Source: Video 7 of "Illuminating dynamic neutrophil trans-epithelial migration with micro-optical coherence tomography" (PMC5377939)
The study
The authors use micro-optical coherence tomography (µOCT), a label-free method with about 1 µm axial resolution, to film human blood neutrophils crossing a monolayer of T84 human intestinal epithelial cells. The T84 cells grow on the underside of a porous Transwell filter, apical side down. Neutrophils are added above (basolateral side) and the chemoattractant fMLP is placed below (apical side).

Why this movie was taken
It compares neutrophils pre-treated with an antibody against the adhesion receptor CD18 (top row) with neutrophils given an IgG1 isotype control antibody (bottom row). Left: 3D perspective view from the side; the filter appears as two bright lines, with the epithelium beneath it and the glass chamber bottom lower down. Right: 3D bottom-up view of the apical epithelium. Grey level reflects back-scattered light; there is no stain. Volumes cover about 1 mm × 1 mm × 400 µm, one every 10 min for 2 h (13 frames); clock in hh:mm:ss. No scale bar.

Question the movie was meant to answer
Does blocking CD18 change how neutrophils behave during and after crossing the epithelium, and if so, how, where and when?

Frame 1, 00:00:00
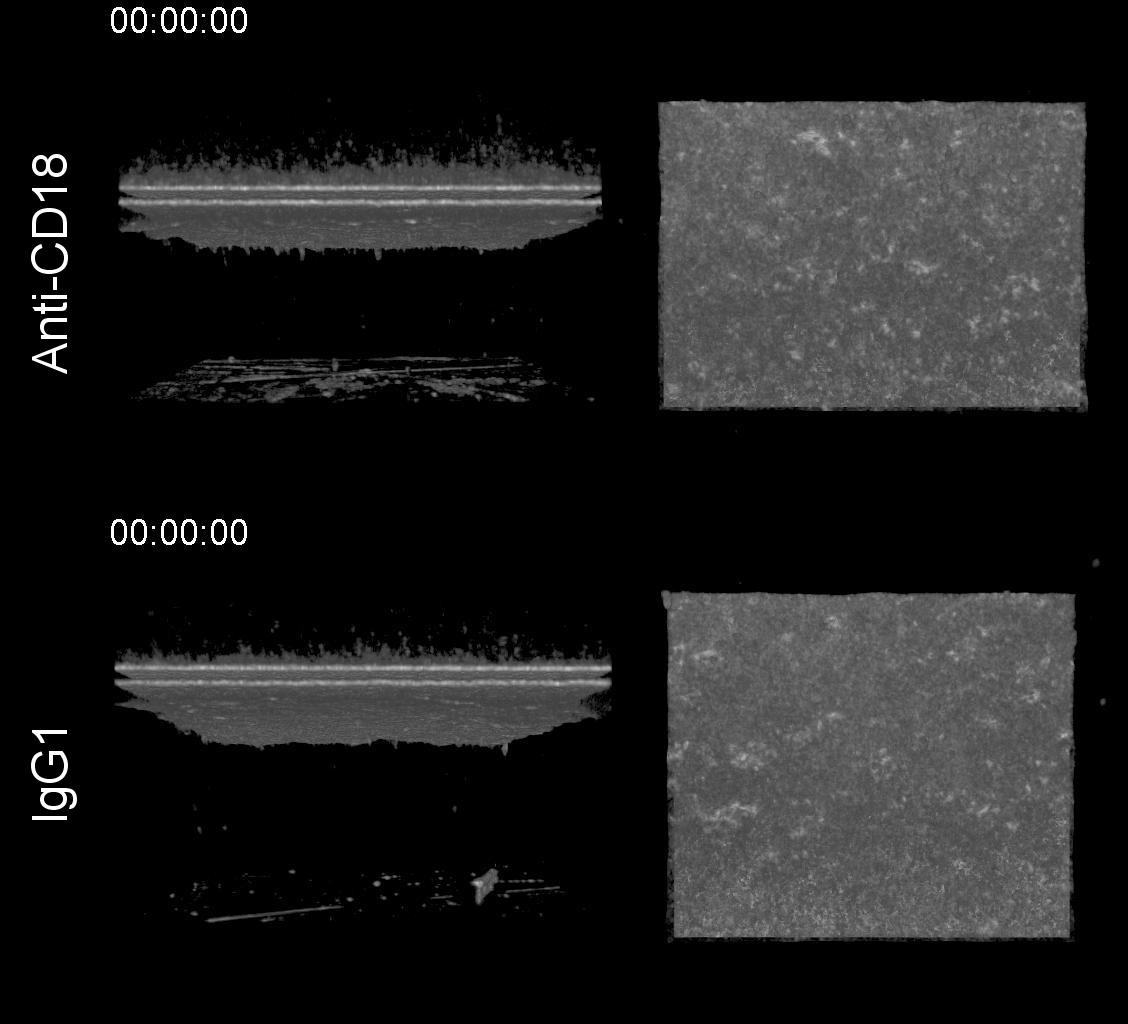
Neutrophils are poised on the basolateral side of a polarized T84 monolayer, which seals the route to fMLP with its tight junctions. In this kind of model, fMLP diffuses up through the junctions, neutrophils sense it through formyl peptide receptors, and they crawl through the filter pores and squeeze between epithelial cells to the apical side. Earlier work shows that firm adhesion to the basolateral epithelium depends largely on the β2 integrin CD11b/CD18; on the apical side, ligands such as ICAM-1 can retain neutrophils that have crossed. Blocking CD18 could therefore hinder entry, weaken apical attachment, or both, while the IgG1 control accounts for nonspecific antibody effects.

At time zero, both conditions look essentially pre-migration. Scattering material, probably settling neutrophils, is piled on the filter, while the apical chamber is nearly empty. The anti-CD18 pile starts roughly twice as large in side view, so the two wells may differ in cell load or in how far settling has gone. The epithelium forms a continuous layer, and its apical face carries only scattered brighter patches in both rows, probably surface relief or cell texture rather than neutrophil clusters. A few small projections and floating particles are too ambiguous to call early arrivals. The chamber floor already carries reflective material, more in the anti-CD18 well, so only later additions there can count as neutrophils that crossed and detached.

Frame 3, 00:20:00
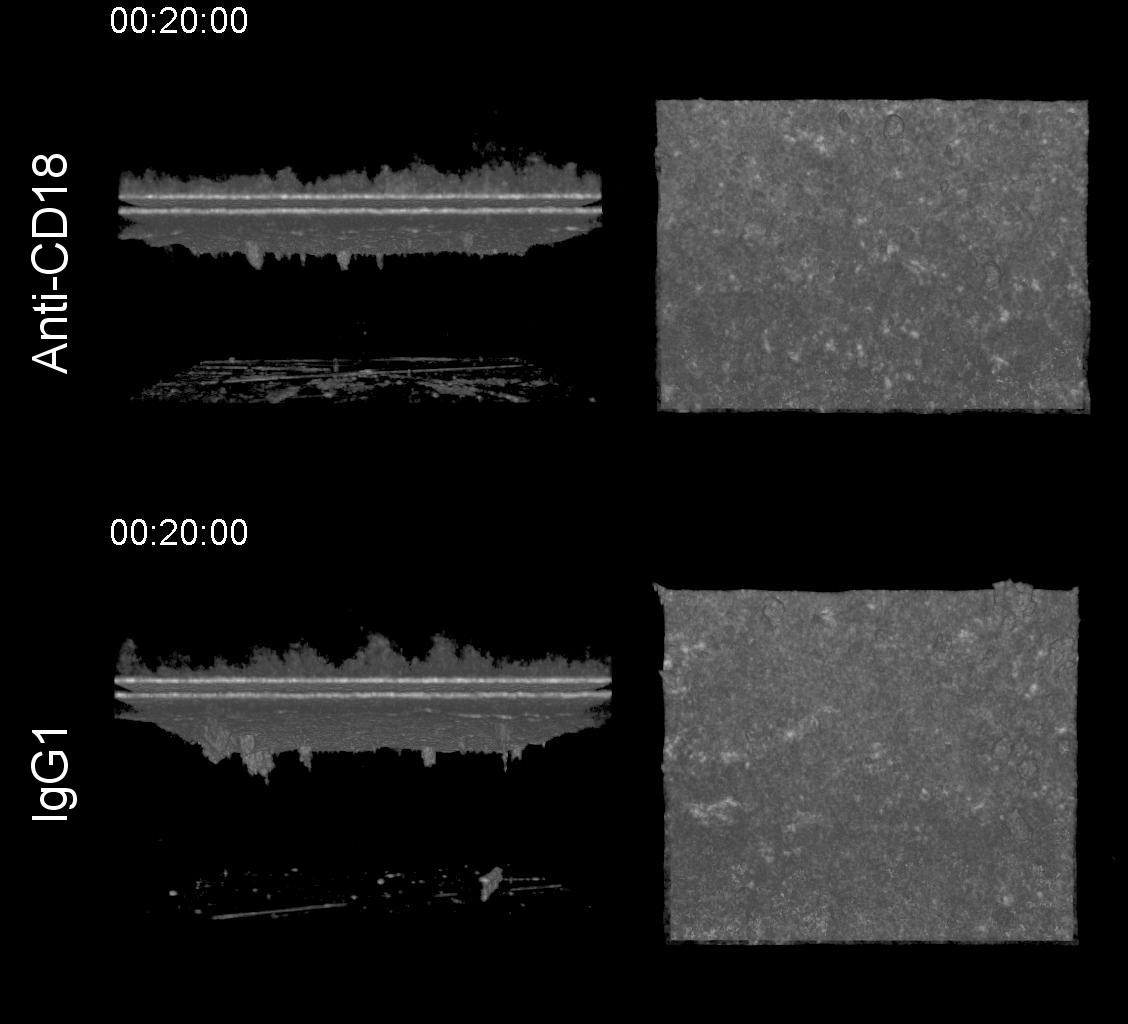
Neutrophils have begun crossing in both conditions, breaking through at discrete sites rather than evenly across the monolayer. On the basolateral side, the loose cells seen at time zero had mostly come down by 10 minutes, but the control pile kept growing and by 20 minutes matches the blocked one in overall extent, so uneven settling rather than a lasting difference in load probably explains the unequal start. Cells gather into mounds that are somewhat taller and more sharply separated in the IgG1 control. Recruited cells may be attracting others with signals such as LTB4, and CD18-dependent adhesion between neutrophils could sharpen the control mounds; β2 integrins support neutrophil swarming elsewhere [PMC8043047].

Apical breakthrough becomes clear mostly between 10 and 20 minutes. Several clusters now hang from the control epithelium, the largest probably containing many cells, while only a few smaller ones hang beneath the anti-CD18 epithelium. CD18 blockade therefore does not abolish crossing here, but fewer cells may be entering or remaining attached. Neither chamber floor has clearly gained material, so detachment does not yet explain the difference; slower entry is the simpler guess.

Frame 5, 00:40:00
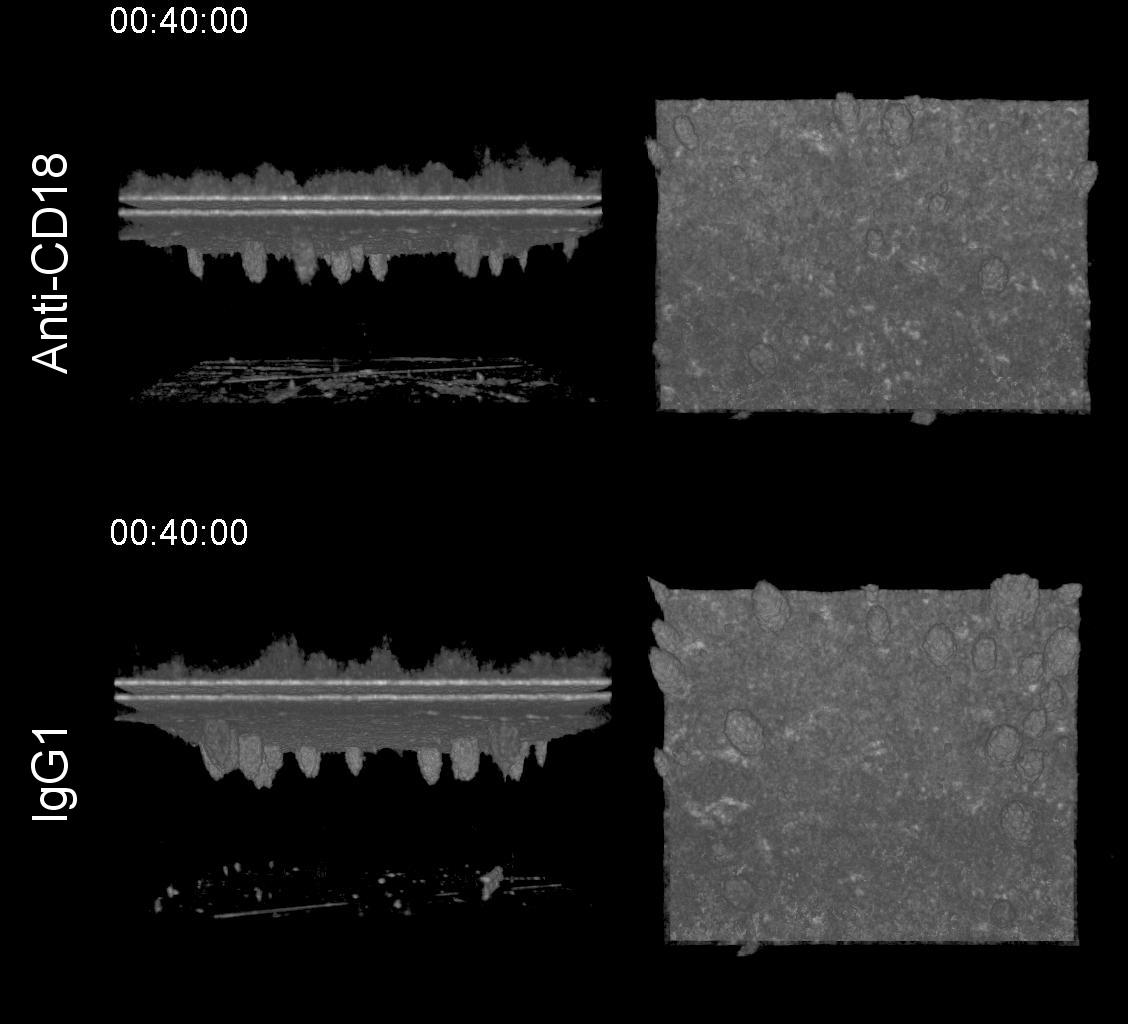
Neutrophils keep arriving at the apical surface, and they build on existing breakthrough sites as well as opening new ones. Several small or ragged clusters present at 20 minutes have become larger, compact, rounded masses in the same places. Cells probably follow one another through junctions already loosened by the first to cross, although neutrophils could also crawl along the apical face to join a cluster.

The anti-CD18 epithelium now carries many clusters too, but they remain mostly smaller and sparser than in the IgG1 control, which fits delayed or reduced entry rather than a block. Their cohesion suggests that clustering does not depend wholly on CD18, unless blockade is incomplete.

Between 30 and 40 minutes, the control chamber floor gains scattered particles, probably the first neutrophils to detach. The anti-CD18 floor gains only a few possible ones, harder to judge against its existing material. Blockade is therefore not yet visibly increasing detachment, and basolateral mounds persist in both wells as a reserve.

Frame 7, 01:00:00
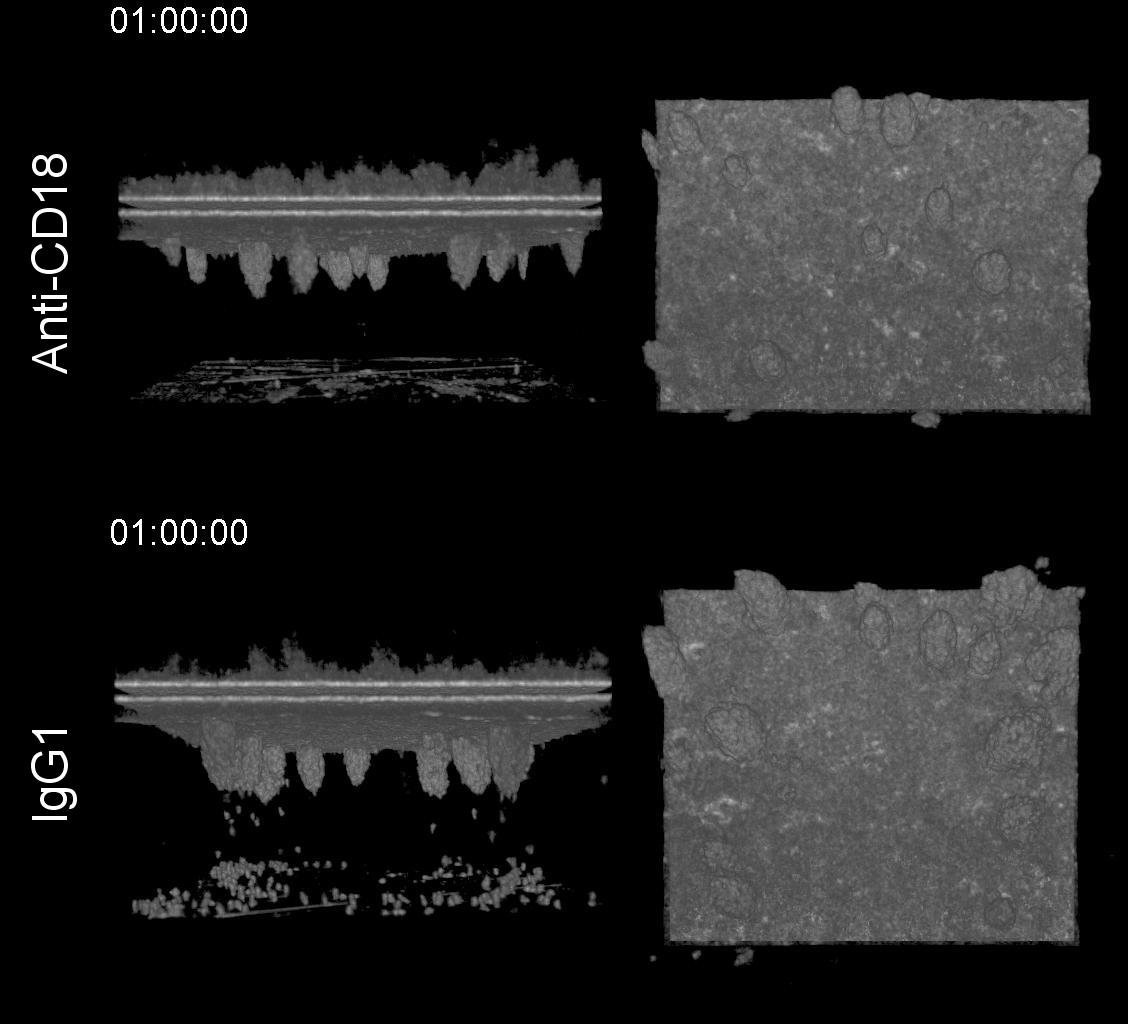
Control neutrophils have begun leaving the apical surface in large numbers, while cells under CD18 blockade are still mainly accumulating there. A modest trickle in the IgG1 well by 50 minutes becomes a shower by 60: single cells are suspended beneath the largest clusters, and many more lie on the floor below. The clusters do not visibly shrink, so new arrivals probably match or exceed losses. Some neighbouring control clusters have also merged, and the basolateral mounds are lower, consistent with that reserve moving through.

Anti-CD18 clusters enlarge and a few more appear, but their floor gains almost nothing. Blockade therefore slows accumulation without stopping it, and the sharpest difference is now detachment. Cells evidently hold on apically despite the antibody, so CD18 is probably not their only anchor there. A simple length threshold looks doubtful: the blocked clusters now hang about as far down as control clusters did at 40 to 50 minutes, when those were already dropping cells. The largest control clusters were wider, however, so mass may still matter, as may CD18-dependent signalling for release. A weakening fMLP gradient could also loosen cells, but would not by itself explain the difference between wells.

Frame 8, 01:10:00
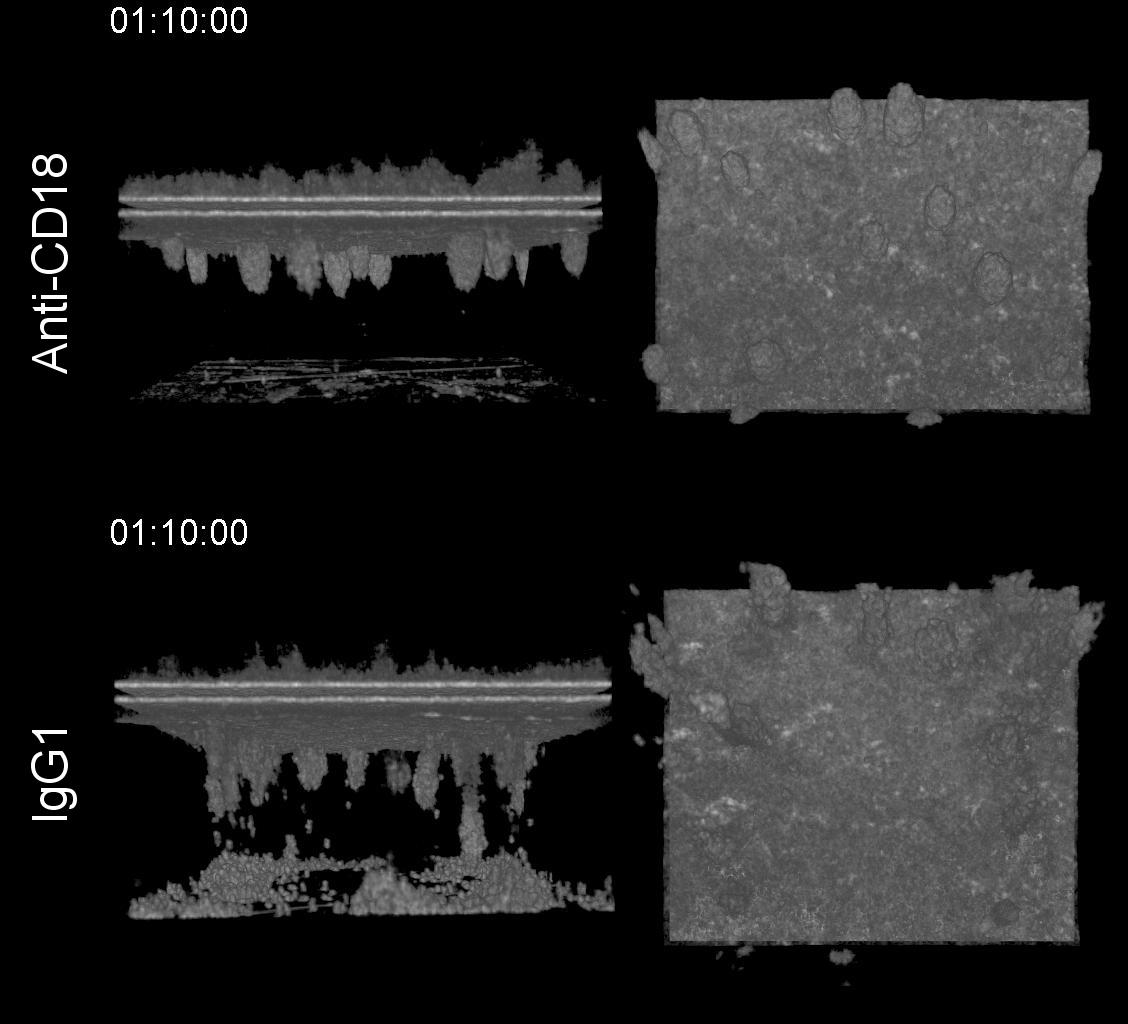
Control neutrophils are now leaving the apical epithelium en masse, and losses have overtaken arrivals. Their compact clusters become ragged or thinner, and some largely disappear from the apical face. One sheds a dense column of cells reaching the floor, where scattered cells have become broad heaps, largely beneath the shedding clusters. That placement suggests sinking under gravity rather than active dispersal, while the column suggests that some cells leave as cohesive streams. Apical anchorage has probably failed under the clusters' weight, through weakening adhesion, or both; a flattening fMLP gradient could contribute.

Anti-CD18 clusters stay rounded and attached, with only slight growth and virtually no new material on their floor, although basolateral neutrophils remain. The blocked cells therefore still stick to the epithelium and to each other. Some smaller control clusters also persist, which fits a size threshold, but a CD18-dependent release signal remains possible. Remaining apical cluster size alone would now underestimate control crossing, because many cells that crossed lie on the floor.

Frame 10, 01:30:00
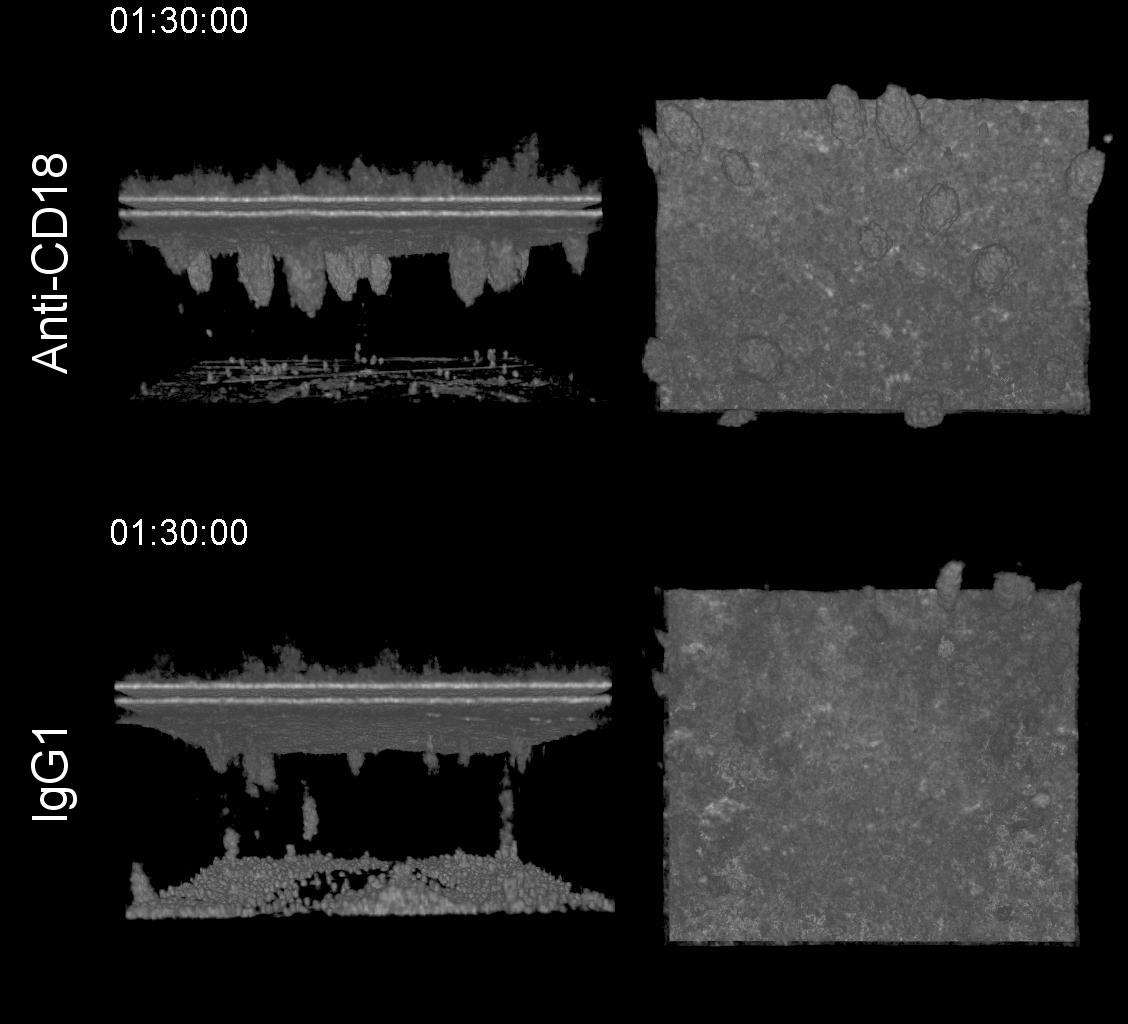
The control epithelium has shed most of its apical neutrophils, in part as whole clumps, while CD18-blocked cells are only starting to detach. In the IgG1 well the attached clusters have shrunk by more than half at 80 minutes and are mostly stubs at 90. Compact clumps are caught in mid-chamber at both times; at 90 minutes one lies directly below a site whose tapered cluster has just gone, so its cells stayed bound to one another after their apical anchorage failed. Floor heaps flatten into a nearly continuous carpet, by slumping or crawling. A thin column at a different site from the earlier one spans the chamber at both 80 and 90 minutes. Free cells should sink within minutes, so this column is probably replenished or held together by cell-cell adhesion or sticky material such as released DNA.

Anti-CD18 clusters keep enlarging, and some neighbours merge. A few single cells lie on their floor at 80 minutes and more at 90, about 40 minutes behind the control trickle. Detachment therefore does not strictly require CD18, unless blockade is incomplete. Yet the blocked clusters now hang as far, and fill as much of the side view, as control clusters did at 60 minutes, when those were showering cells. Delayed growth alone thus fits poorly; firmer retention or a missing CD18-dependent release step is plausible, although the widest control masses may have been heavier.

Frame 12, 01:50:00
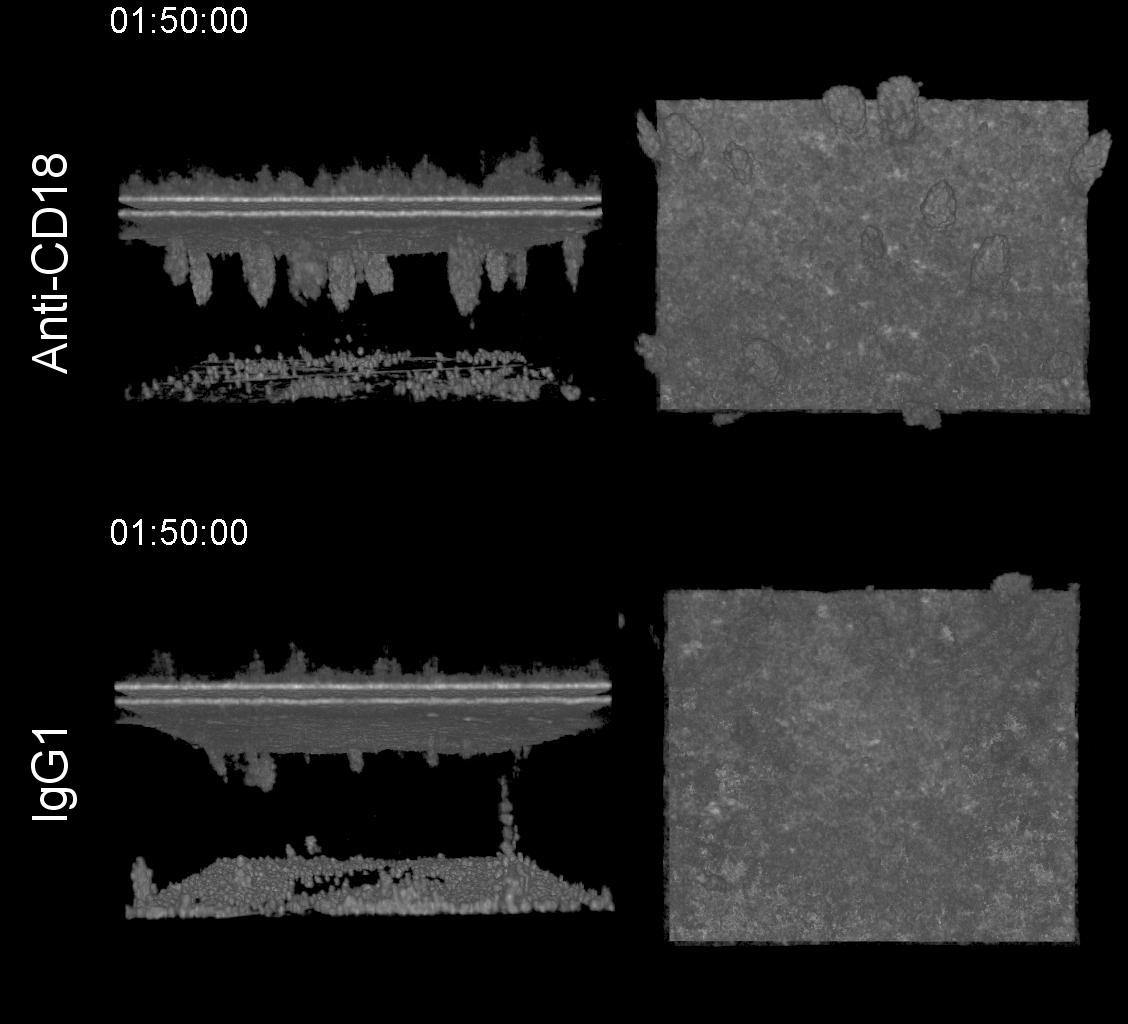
CD18-blocked neutrophils are now detaching more steadily, and at one site a whole mass gives way. At 100 minutes one of the largest anti-CD18 clusters, at the near edge of the imaged volume, appears as a long, tapered body stretching most of the way to the floor, its upper end apparently below its former attachment. It was probably caught while peeling off or sinking. By 110 minutes only a shorter, ragged cluster hangs there, either a remnant or a partial refill. Cells in the mass held to one another while its apical anchorage yielded, much as in the control shedding, so this cohesion probably does not need CD18. Failure of such a large cluster fits a size or weight threshold, but similarly large neighbours persist, so local adhesion must matter too. Floor cells increase widely, suggesting that other clusters also shed single cells.

The anti-CD18 basolateral layer is hardly smaller than it was at 60 minutes, consistent with slow entry. In the control, few apical clusters remain and the floor carpet changes little, but its basolateral layer still fills over half the side-view area it had at 20 minutes, so the reserve is reduced rather than spent. The control column persists even as its upper end thins and seems to separate from the epithelium, favouring cohesion over continual replenishment.

